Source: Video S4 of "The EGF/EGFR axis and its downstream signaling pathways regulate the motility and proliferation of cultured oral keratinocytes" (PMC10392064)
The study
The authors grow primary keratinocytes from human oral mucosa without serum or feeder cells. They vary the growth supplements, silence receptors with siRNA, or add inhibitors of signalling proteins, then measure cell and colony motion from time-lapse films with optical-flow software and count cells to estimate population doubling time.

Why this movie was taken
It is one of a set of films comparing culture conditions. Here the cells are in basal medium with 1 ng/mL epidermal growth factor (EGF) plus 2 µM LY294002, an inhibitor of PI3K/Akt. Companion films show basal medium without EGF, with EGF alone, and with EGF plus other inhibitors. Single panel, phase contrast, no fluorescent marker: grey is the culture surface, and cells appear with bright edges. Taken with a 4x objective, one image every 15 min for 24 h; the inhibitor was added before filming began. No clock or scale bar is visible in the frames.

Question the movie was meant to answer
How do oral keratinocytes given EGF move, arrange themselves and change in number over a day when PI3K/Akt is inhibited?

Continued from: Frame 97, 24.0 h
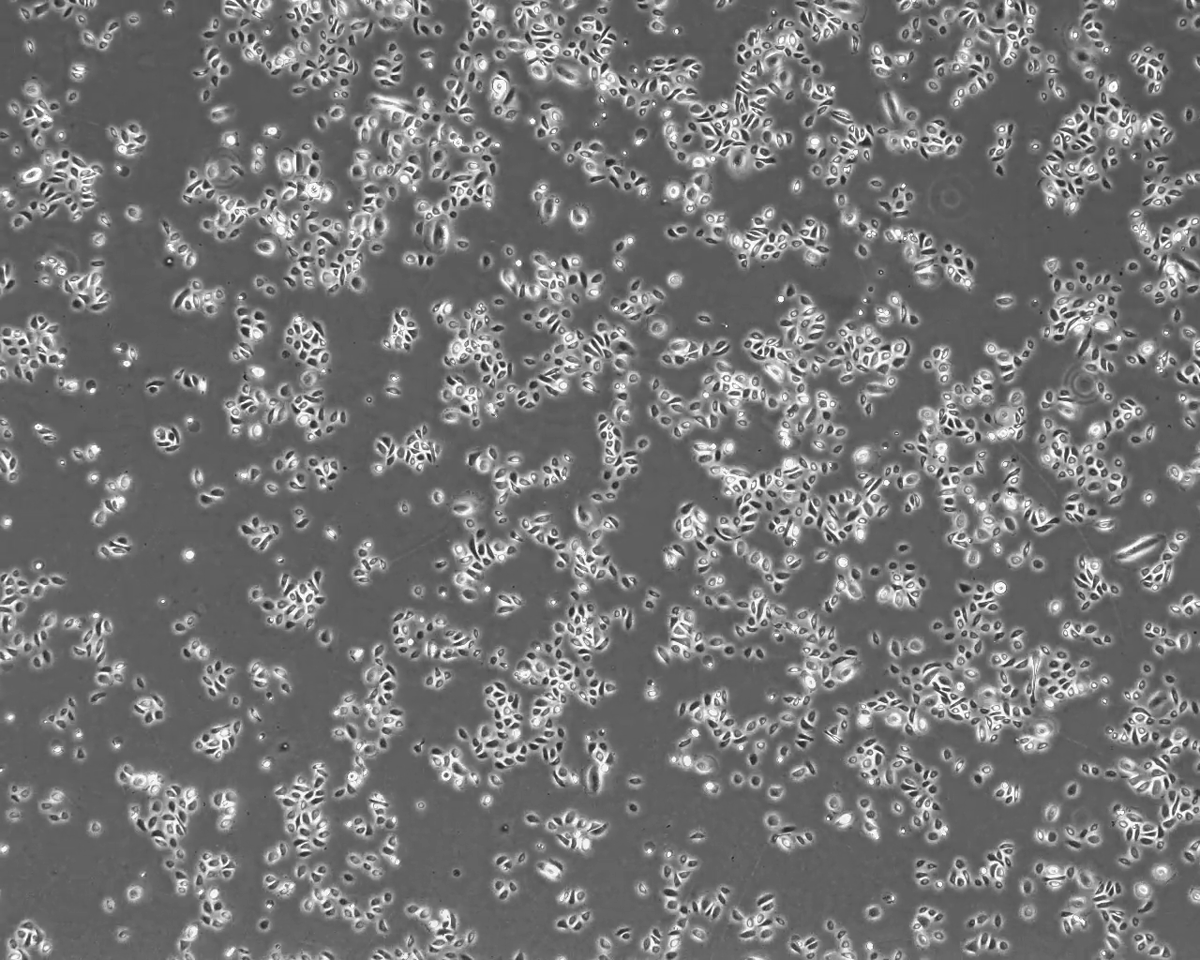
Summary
EGF drives oral keratinocytes through ERK and PI3K; here LY294002 weakens the PI3K branch. From 0 h, small, probably proliferative cells crawled, joined groups and left them. Chains and bridges often broke within hours (1.8–2.2 h, 10.5–10.8 h), islands merged (15.2–15.8 h) and reopened (16.2–17.0 h), and networks around bare surface fell apart (18.8–19.2 h, 21.2–22.8 h). Traction against weak contacts probably explains this. Small cells divided throughout: a cell rounds for about 15–45 minutes, pinches and leaves two daughters (for example 0.8–1.2 h, 8.2–8.8 h, 18.2–18.8 h).

Remodelling was strongest where groups were close enough to exchange cells; several small, isolated islands in the left half occupied nearly the same places all day, some visibly gaining cells. Cell number rose by about a third to 60%, depending on how cells are counted, and covered area from 54% to 68%. Movement held steady for about 10 h, then declined by about a third by the end. Large cells switched between disc and spindle forms.

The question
The movie largely answers this. Movement persists from 0 to 24 h without a shared front. At similar local density it starts about 15–25% below the EGF-only companion film, and falls from about 10 h to near the level of the film without EGF by 23 h. Arrangement is clear: islands remain loose, with gaps between cells; crowded groups merge and split, while some isolated ones persist, and no continuous sheet forms. Number increases through divisions that can be followed, but less than with EGF alone, where covered area rises from 61% to 90%. These are single fields with different starting densities, so the differences need replicate films. How fully PI3K was blocked needs an Akt phosphorylation assay.

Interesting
First, migration slows only after about 10 h, in sparse and crowded areas alike. EGF-only cells show a smaller, later decline at comparable density, so crowding is not the whole cause. Slow loss of PI3K- or mTOR-dependent growth support, or exhausted EGF, could act. The slowing is fairly certain, the cause is not. Refreshing medium with or without inhibitor at 10 h, while measuring phospho-Akt and phospho-S6, would test it.

Second, isolated islands in the left half stay in place from 0 to 24 h while crowded groups exchange cells. Neighbours may supply contacts that pull islands apart, or local attachment may hold islands in place. The persistence is fairly certain, the cause is not. Tracking cells at several seeding densities, with E-cadherin blocked, would test it.

Third, one large cell near the right edge can be followed for the whole film. It changes between broad and spindle forms early, becomes a long spindle by about 10 h and keeps that form, and travels slowly toward the lower edge, roughly three of its own lengths in 24 h. Differentiating cells may keep persistent polarity while Rac-driven protrusion and Rho-driven retraction shift their shape. The track is fairly certain, the mechanism speculative. Involucrin staining, with Rac and Rho biosensors with and without LY294002, would test it.

